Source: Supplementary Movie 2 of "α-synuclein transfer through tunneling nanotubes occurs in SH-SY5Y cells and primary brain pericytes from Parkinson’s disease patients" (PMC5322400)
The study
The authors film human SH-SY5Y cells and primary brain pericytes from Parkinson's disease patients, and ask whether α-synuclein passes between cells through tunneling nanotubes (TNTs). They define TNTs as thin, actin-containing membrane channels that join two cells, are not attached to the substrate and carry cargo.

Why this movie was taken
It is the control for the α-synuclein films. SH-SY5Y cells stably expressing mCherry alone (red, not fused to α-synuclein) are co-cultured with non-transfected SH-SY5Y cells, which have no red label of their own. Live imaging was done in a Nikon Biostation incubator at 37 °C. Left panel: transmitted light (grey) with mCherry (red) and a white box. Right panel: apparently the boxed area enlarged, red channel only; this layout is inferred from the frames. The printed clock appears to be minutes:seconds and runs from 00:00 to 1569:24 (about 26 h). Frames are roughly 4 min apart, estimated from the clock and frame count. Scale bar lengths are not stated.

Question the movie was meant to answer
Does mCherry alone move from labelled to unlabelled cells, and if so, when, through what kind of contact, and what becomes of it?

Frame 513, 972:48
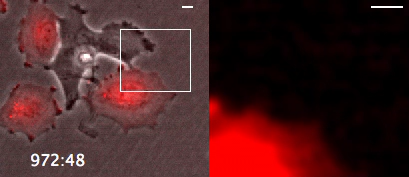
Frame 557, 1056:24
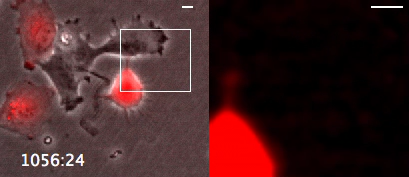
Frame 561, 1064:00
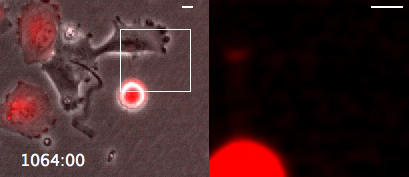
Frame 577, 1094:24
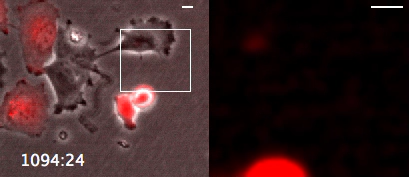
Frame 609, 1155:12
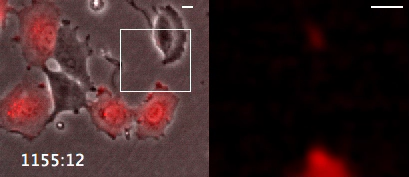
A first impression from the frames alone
The only credible mCherry transfer coincides with the donor's mitotic rounding. Seen: the donor's broad contact with the daughter narrows to a neck, then to a thin mCherry-containing bridge as the donor rounds (1056:24). A patch lies inside the recipient's outline by 1060:12-1064:00, and it is a separate spot by 1094:24, when the donor has divided. Earlier hours of broad contact left no visible label. Known: rounding cells dismantle adhesions and leave retraction fibres, and in other work TNTs can form as cells move apart. Inference: mitotic retraction may turn an ordinary contact into a tether that sheds or delivers cytoplasm, making donor division a trigger for handover even without α-synuclein. The recipient was itself born about four hours earlier (cleavage by 828:24), so its early G1 state could also matter. This is one event, so causation is not shown.

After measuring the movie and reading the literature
Dividing cell leaves red protein in its neighbour
In one filmed division, a red-labelled cell rounds up, its contact with an unlabelled neighbour thins to a strand, and a small red patch stays with the neighbour for over eight hours; the authors report this event themselves.

First, the limits. The wider claim, that donor division triggers handover, needs transfers counted per mitotic and per interphase retraction. Two films cannot supply that. What follows is 1 handover in 1 division of a labelled cell touching an unlabelled one.

The event is real. The contact has narrowed to a neck by frames 541-553, before the donor rounds. At 557 (1056:24) a thin red strand with a red knob at its far end spans the gap. At 559 the knob is a patch on the neighbour's edge, still joined to the donor. The strand fades to noise by about 567 and the patch remains. It travels with the neighbour for about 505 minutes without dimming and shows in both panels. It is not halo bleed.

'Only' needs care. A red spot of similar brightness lies on a refractile body beside the unlabelled cells from the first frame, probably debris.

The likely biology is simple: rounding pulls the donor away, the last attachment becomes a strand, it breaks, and the far piece stays. Whether material crossed an open tube or was torn off and engulfed is unresolved. The compact spot favours a remnant. The neighbour's body is about one grey level redder afterwards, which speaks the other way, but the shift depends on the mask and is near noise.

Evidence on a mitotic trigger is mixed. For it, threads to the same donor in interphase (frames 231-247) broke without leaving red, 0 of 1, though they held no visible red. Against it, the paper shows transfers when non-mitotic cells part (Figs 1b, 3e, 3g) and a mitosis with connections but no transfer (Fig. 2b), beside one pericyte mitosis with transfer (Fig. 3f). A second tether of this donor left no visible red. Movie 1's dividing mCherry cell is isolated.

The authors already report the event: the legend names transfer of mCherry through TNTs during mitosis, the Results name a TNT formed by dislodgement during mitosis, and the Discussion suggests that the rise in TNTs at mitosis may matter. Fig. 5 counts TNTs and transfers but does not separate mitosis. New here are small details only: neck before rounding, parting time, recently born recipient. My searches, limited to titles and abstracts, found no count per retracting contact.

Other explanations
1. Cargo is a torn-off donor remnant stuck to or engulfed by the recipient, not passage through an open tube. For: compact spot first seen at the strand's tip. Against: the recipient's body, spot excluded, is slightly redder after the event, +1.1 to +1.35 grey levels at 585-650 (SEM 0.3-0.4) against -1.1 to +0.1 before; but at 559-583 it is +0.1 to -0.1 with wide exclusion, and at 651-720 it falls from 1.4 to 0.6 as the exclusion widens. This is near the noise and spill-over level, so it neither shows nor excludes a little soluble mCherry. About 55% remnant, 25% open tube, 20% undecided.
2. Pre-existing red debris. For: red refractile body from frame 1. Against: patch continuous with the strand at 559 and elsewhere in the field. About 4%.
3. Halo bleed or display artefact: negative halo test, seen in both panels. About 1%.
4. Recipient's early G1 state. For: born about four hours earlier. Untestable, n = 1. About 10% as a contributor.
5. Any retraction will do, mitosis is incidental. For: Figs 1b, 3e, 3g. Against: 0 of 1 interphase detachment in this movie, weak. About 65%.

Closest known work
PMC5322400 (source, opened) is the nearest: same event, same stated mechanism (dislodgement during mitosis). Left over as new: only the neck narrowing before rounding, the parting at frames ~561-567, and the recipient's birth about four hours earlier.
PMC13193222 (opened in passages): DNA passes through nanotubes between human cells after mitotic errors; differs in cargo, and the passages read do not concern handover by a rounding cell.
Abstract openings only: PMC7423972 (rounding mechanics), PMC9106588 (adhesion disassembly and retraction fibres at mitotic entry), PMC7617726 (migrasomes on retraction fibres, taken up by recipients), PMC5505699 (mitosis-driven entosis). These explain parts of the process; none, as far as read, describes this event.

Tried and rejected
Halo bleed. Repeated frames. Debris as origin. Brightest-spot count as proof of no earlier transfer: rejected, edge glow and red debris dominate it before 549. Rise in spot signal as continued import: rejected, after parting. Diffuse mCherry in the recipient: small, mask-dependent shift, inconclusive. Second tether to the left as another transfer: no lasting red seen. Movie 1 as a repeat: wrong geometry.

